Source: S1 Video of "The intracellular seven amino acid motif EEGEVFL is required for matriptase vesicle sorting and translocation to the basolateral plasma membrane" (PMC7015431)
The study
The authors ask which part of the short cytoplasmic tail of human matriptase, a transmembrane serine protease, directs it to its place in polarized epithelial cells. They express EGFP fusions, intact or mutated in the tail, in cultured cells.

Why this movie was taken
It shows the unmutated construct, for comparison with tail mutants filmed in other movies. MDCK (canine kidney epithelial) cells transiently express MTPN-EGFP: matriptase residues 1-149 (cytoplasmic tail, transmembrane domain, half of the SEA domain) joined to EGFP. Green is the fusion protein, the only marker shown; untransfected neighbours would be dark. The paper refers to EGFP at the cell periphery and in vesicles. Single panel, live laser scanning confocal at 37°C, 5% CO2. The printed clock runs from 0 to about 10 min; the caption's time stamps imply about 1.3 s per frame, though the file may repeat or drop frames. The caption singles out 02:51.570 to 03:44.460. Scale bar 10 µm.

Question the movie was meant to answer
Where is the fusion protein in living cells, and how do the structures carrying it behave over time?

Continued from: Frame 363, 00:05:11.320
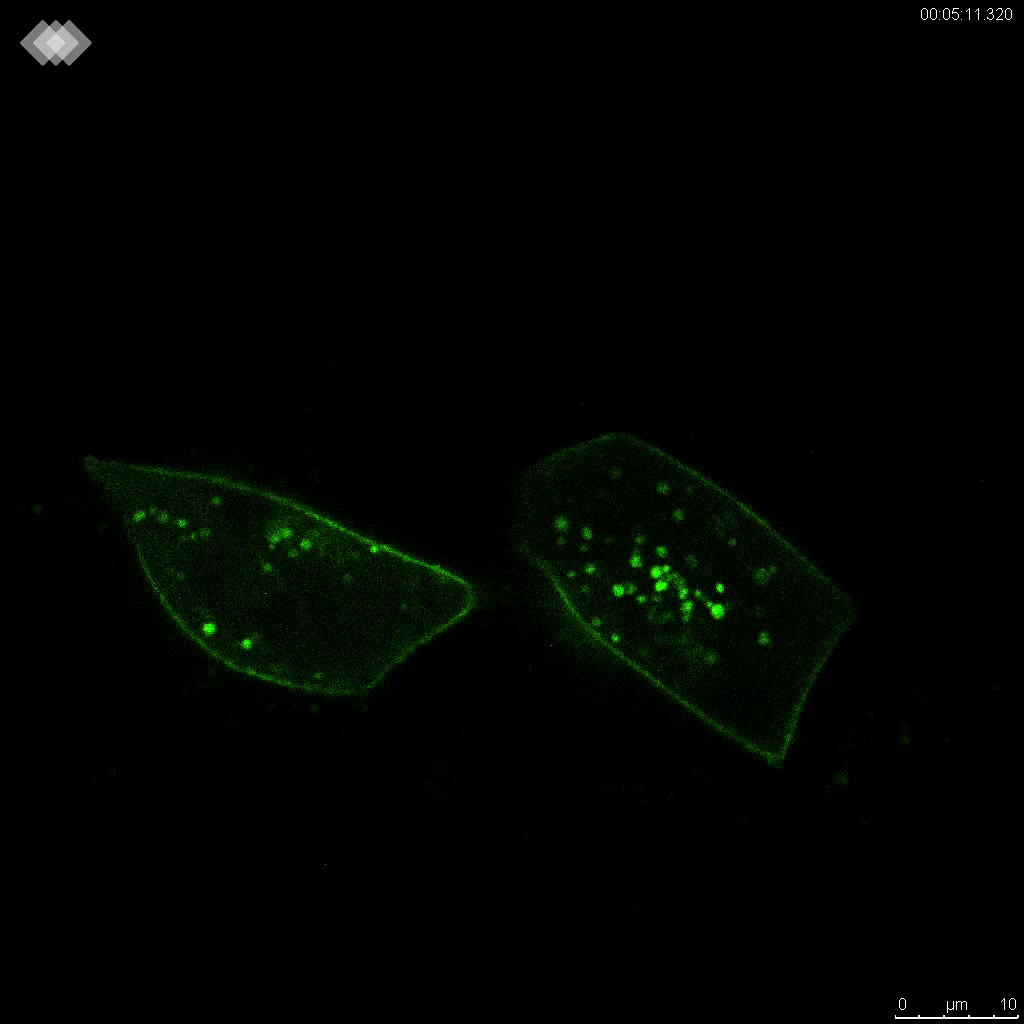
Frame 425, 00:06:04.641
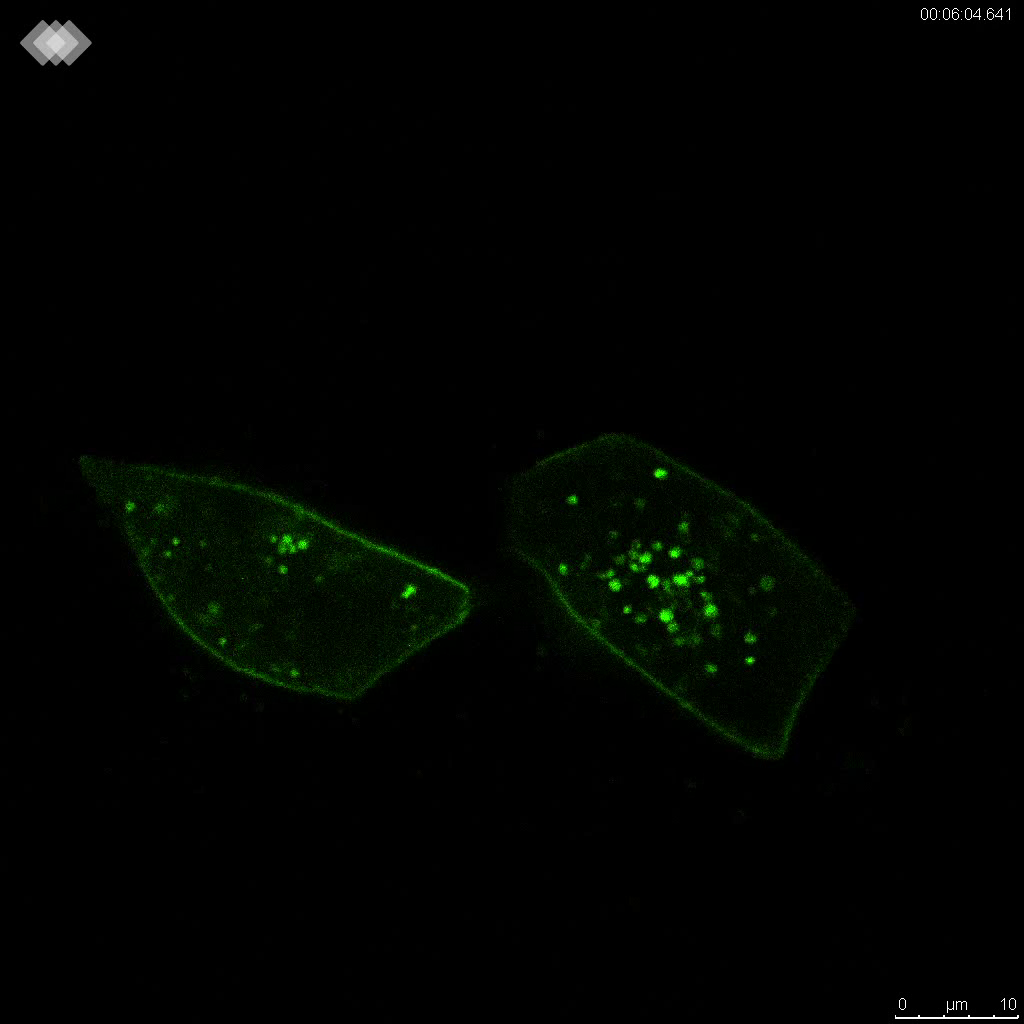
The left cell sends an MTPN-EGFP vesicle tipward on a clear run along the upper side of the dim, vesicle-free area. It emerges from haze beneath the upper border at about 05:13, covers about 7 µm in 14 s and reaches about 1 µm/s, then slips back about 1 µm and stays within about 1 µm from 05:34, ending two-lobed. Its successive positions leave little doubt about identity here. Such a run and pause suit a microtubule motor followed by release or capture by a tether.

The spot parked at the upper border is a different vesicle, since both are visible at 05:15. It slides under 1 µm along the membrane and blurs by 05:18, and spots reappear along that strip within seconds, so delivery is not shown. Both lower-border vesicles fade to haze in place by about 05:20. The bright vesicle further up that side is already visible at 05:15 beside them, so it is not one of them. Both interiors dim and the right facing edge draws back during this time, so defocus probably explains these losses.

In the right cell, the facing-side vesicle again has a companion at 05:47, but by 06:04 its place is empty and vesicles lie on either side, another reversible contact if identities hold.

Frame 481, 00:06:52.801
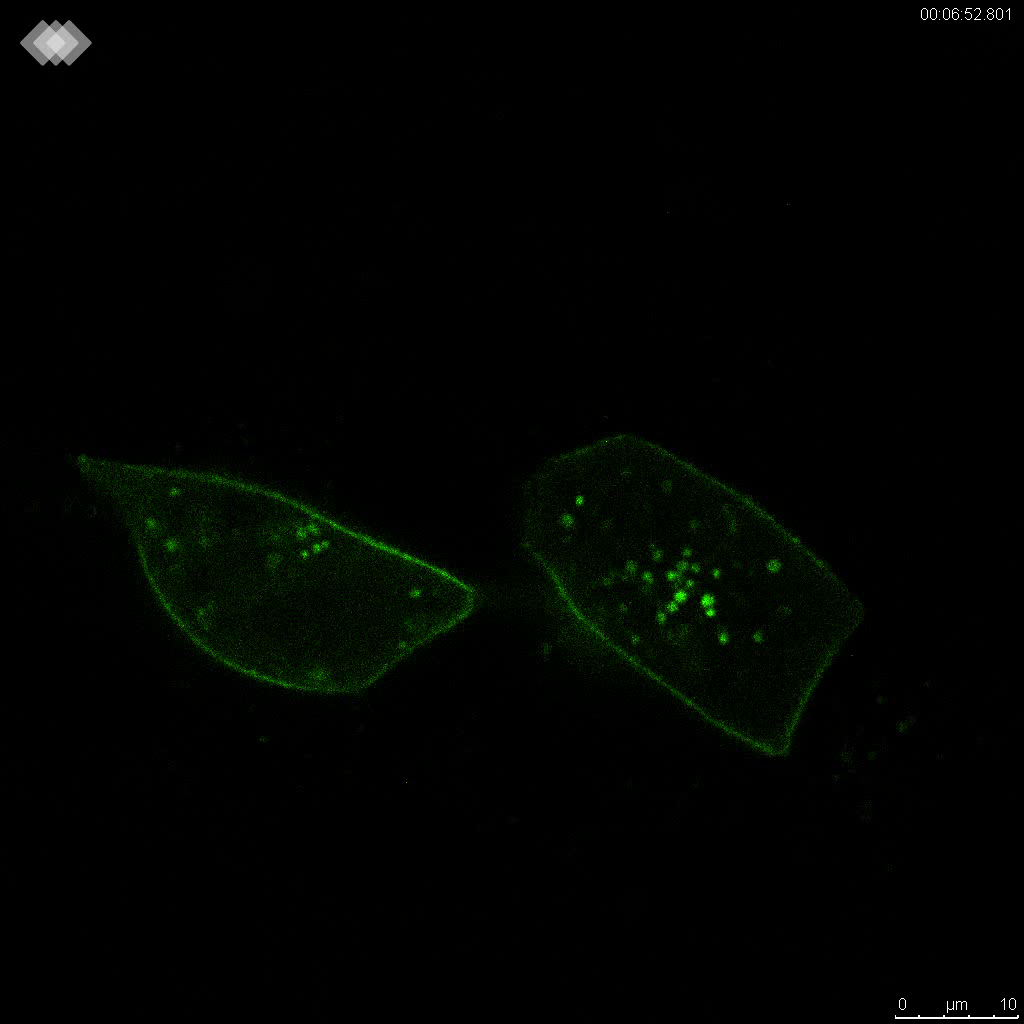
The left cell holds an MTPN-EGFP vesicle near its tip for the whole 48 s, within about 0.7 µm, strengthening the case for capture by a tether after its earlier run. Its second lobe comes and goes, so this contact again looks reversible. The group beneath the upper border shifts about 2 µm tipward yet stays together, perhaps caged by the cytoskeleton.

Near that cell's lower border, a vesicle visible from 06:21 stays within roughly a micron, dims, brightens strongly by 06:45 and is only haze 7 s later. Movement through focus explains this better than cargo loading and delivery, as the border does not brighten locally.

In the right cell, a bright vesicle near the upper border lingers for about 31 s, shifts just over 1 µm inward by 06:39, then drops within 2 s to a faint spot. The cluster also thins and dims, while the left tip sharpens and the right facing edge draws back, so focal drift could account for these losses. Faint signal between the cells could be a thin, out-of-focus protrusion. Both surface pools persist.

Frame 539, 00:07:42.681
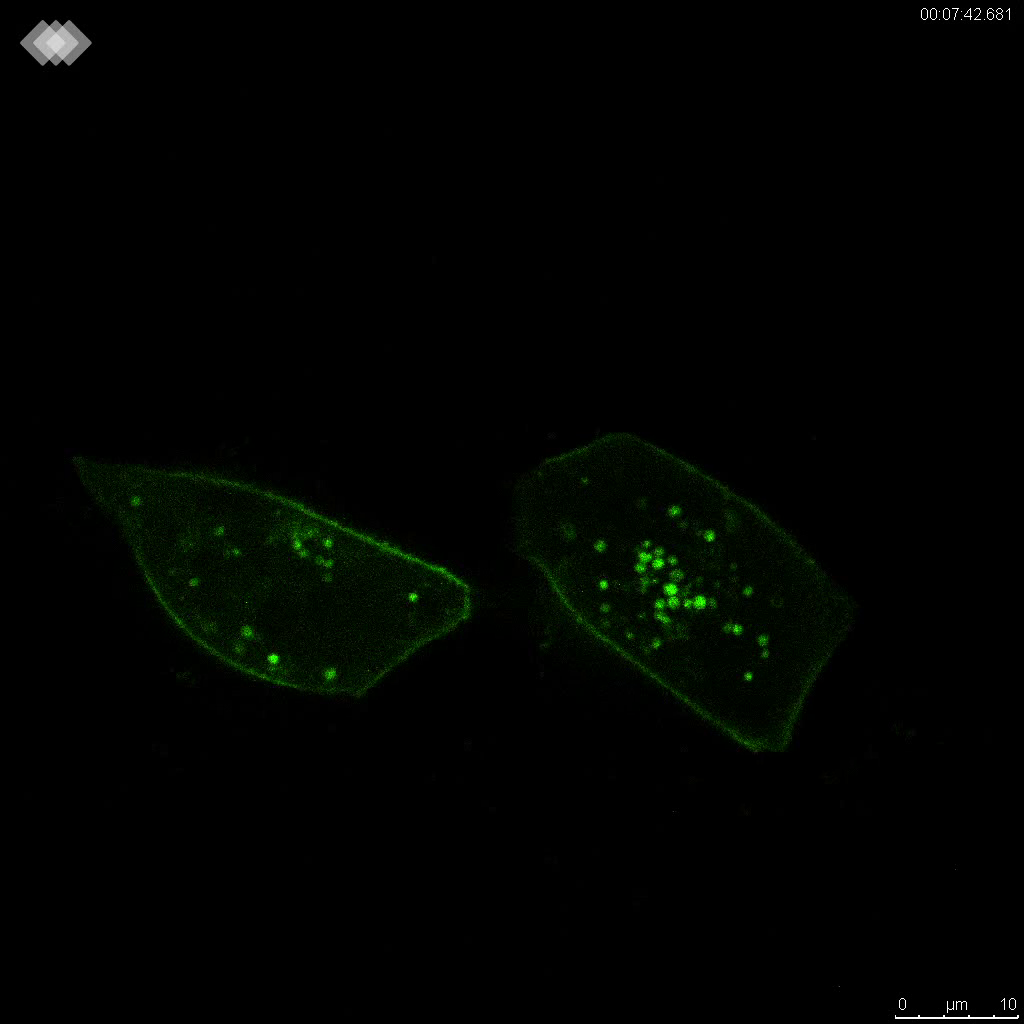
The right cell's central cluster refills with bright MTPN-EGFP vesicles, mostly between 07:16 and 07:27, supporting the view that its earlier thinning was focal drift and not loss of cargo. The left tip turns blunt and the right facing edge extends over the same period, and many vesicles sharpen together in both cells, which local synthesis or loading would not do so fast.

The left cell's tip vesicle dims and recovers but hardly moves, so its confinement now exceeds 90 s if identity holds. The vesicle that had blurred near the lower corner also sharpens again within about a micron of its earlier place and stays nearly stationary, so it had left focus and kept its cargo, and others gather along the lower border.

In the right cell, two upper vesicles close from about 2 µm into a compact, lobed body by 07:16, then show separately again, another reversible contact. Nearby, one vesicle shifts about 1 µm to the facing membrane and is gone by 07:27. Delivery is possible, but the border does not brighten. Both surface pools persist.

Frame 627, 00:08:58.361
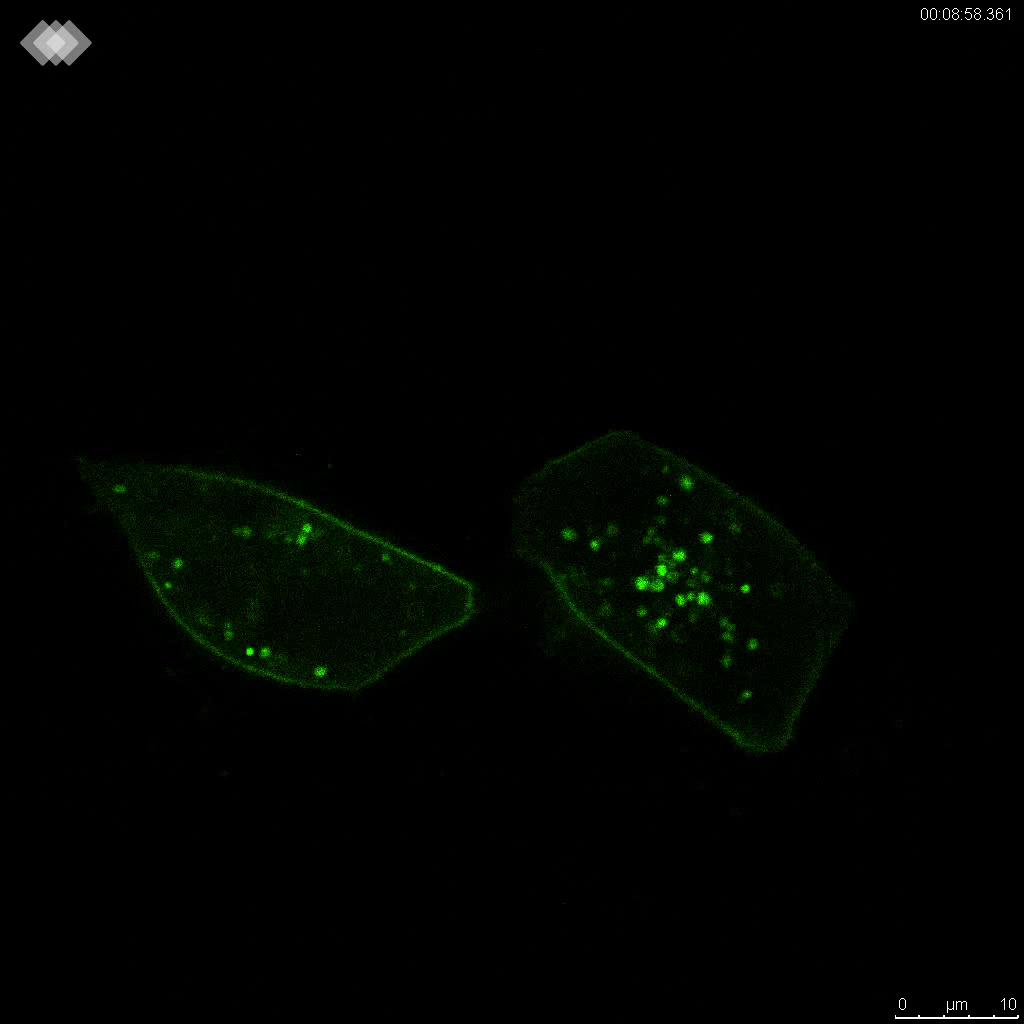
The right cell keeps several MTPN-EGFP vesicles in place for about a minute while its central cluster seems to empty and refill, which again favours focal drift over cargo loss. The cluster dims by 08:08, is sparse at 08:20 and regains bright vesicles by 08:46. The left tip sharpens and blunts in step, and the right facing edge draws back and extends. One vesicle near the upper border stays bright from 07:54 within about 1 µm, and another on the facing side stays within just over 1 µm for the whole interval, sharp by 07:50 and varying in brightness. Both are probably tethered or caged, and may lie at a different depth from the cluster.

At 08:08 a spot touches that cell's facing membrane, but it is gone 12 s later without local brightening, so delivery is unproven.

The left cell's long-confined tip vesicle blurs by 07:54, sharpens briefly at the same place at 08:00 and is lost by about 08:07, most simply because the focus leaves it. The one at its lower corner holds within about half a micron until 08:50, then shifts just over 1 µm along the border in 3 s, so its confinement can slip. Lower-border vesicles fade, then two bright ones lie side by side by the end, still distinct. Both surface pools persist.

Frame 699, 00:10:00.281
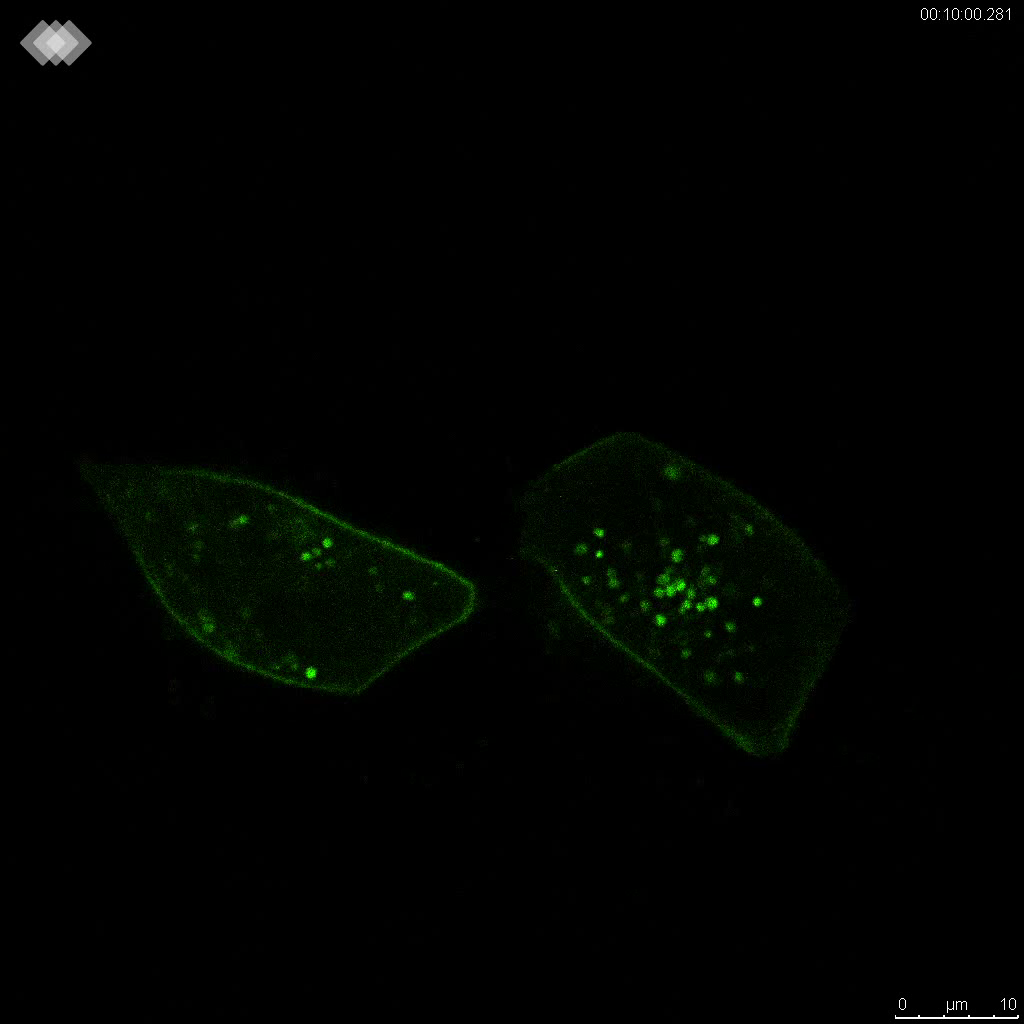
The cells end the movie with MTPN-EGFP still at both surfaces, around vesicles that keep shifting, pausing and meeting. Both borders are now nearly two-fifths dimmer than at the start and the interiors somewhat more, which bleaching and slow focal drift explain more simply than loss of fusion protein. The left cell's lower-border pair parts to over 3 µm by 09:08. One vesicle then appears within about 1.6 µm of the corner vesicle, backs off by 09:31 and is gone from view by 09:36. If it is one vesicle, opposing motors could explain the reversal. The corner vesicle stays within about 1 µm for this whole minute, which strengthens the case for tethering. Another bright vesicle appears by 10:00 close to where the confined tip vesicle had been, through transport or entry into focus.

In the right cell, the long-confined upper vesicle drifts about 1.5 µm along the nearby border in the last 10 s, stays bright until 09:57 and is hazy by 10:00, suggesting release together with loss of focus. The facing-side vesicle seems to drift nearly 2 µm inward and ends beside another.

Over ten minutes the intact tail construct occupies both pools, but no fusion with or budding from the surface was clearly seen. Slow or small exchange remains possible.

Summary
The two MDCK cells hold the matriptase tail fusion in two pools: a continuous border, consistent with lateral plasma membrane, and many internal vesicles, probably endosomes or other post-Golgi carriers. Both pools are present at 00:00 and still there at 10:00. By then the borders are nearly two-fifths dimmer and the interiors somewhat more, most simply through bleaching and slow focal drift. The vesicles alternate between confinement and short shifts. In the left cell they skirt a dim area that is probably the nucleus. One run there is clear: about 7 µm in 14 s, reaching 1 µm/s, then a pause near the tip (05:13-05:34), as expected of a microtubule motor. Late in the movie a vesicle near the lower corner stays within about 1.7 µm for over 2 min. Vesicles meet often, but the left cell's lower-border pair touches and parts repeatedly (02:21-05:11), so most contacts look reversible. From about 01:10, both cells lose and regain sharp vesicles together roughly every 80 s, while their borders brighten and dim in the opposite sense and the right facing edge moves back and forth by about 1 µm. Two cells that do not touch changing in step points to focal depth, so many appearances and losses are not traffic. No delivery to or uptake from the surface is clearly seen.

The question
The movie answers the question partly. It answers location clearly: intact MTPN-EGFP lies at the cell periphery and in vesicles, as 00:00, 02:39 and 10:00 all show. It answers behaviour only in part. The vesicles jiggle, pause, shift by a few microns, sometimes run and pair reversibly. Within the captioned interval one waits beside the left cell's short edge for nearly 30 s, then steps about 2 µm toward the lower corner (03:38-03:44). Their fate stays unresolved, because vesicles leave focus and most identities are uncertain between frames. One section without apical or basolateral markers cannot establish polarized sorting. In the companion movies, the tail-deleted fusion fills cytoplasm and nucleus, and the 33-39 deletion outlines nuclei and a network resembling endoplasmic reticulum. Neither shows this sharp border with bright vesicles, so the tail probably matters for membrane insertion and export, though each is one field.

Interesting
1. The vesicles touch for seconds to minutes, then part (left cell, lower border). This could mean tethering without fusion, or brief exchange of cargo. I am moderately sure of the contacts, less of identities. Fast volumetric imaging with Rab5, Rab7 and Rab11 markers, plus photoactivated cargo, would test it.

2. The left cell parks a vesicle in line with its membrane near the lower corner (04:06-04:45). The vesicle then slides round the corner, dims within the membrane line and is gone by 05:00. It could have fused, detached or left focus. I am sure of the path, not of the ending. Imaging at the membrane with a pH-sensitive tag on the lumenal side would separate these.

3. The right cell has a weaker border and more of the brightest vesicles, although both cells begin with similar numbers. Expression level, endocytic rate, lumenal pH or focal height could set this balance. I am sure of the difference in this section, not of its cause. Whole-cell stacks of many cells, surface labelling of the extracellular EGFP and dynamin inhibition would separate these.

4. Faint spots lie outside both bright outlines, notably beyond the right cell's lower end (00:00, 02:39, 05:11). They could be released fusion protein taken up by dark neighbours, weakly expressing cells, thin processes or autofluorescence. Similar bodies lie outside the bright cells in the 33-39 deletion movie, so they need not depend on the intact tail. My confidence is low. Co-culture with membrane-labelled untransfected cells and a mock-transfected control would tell.

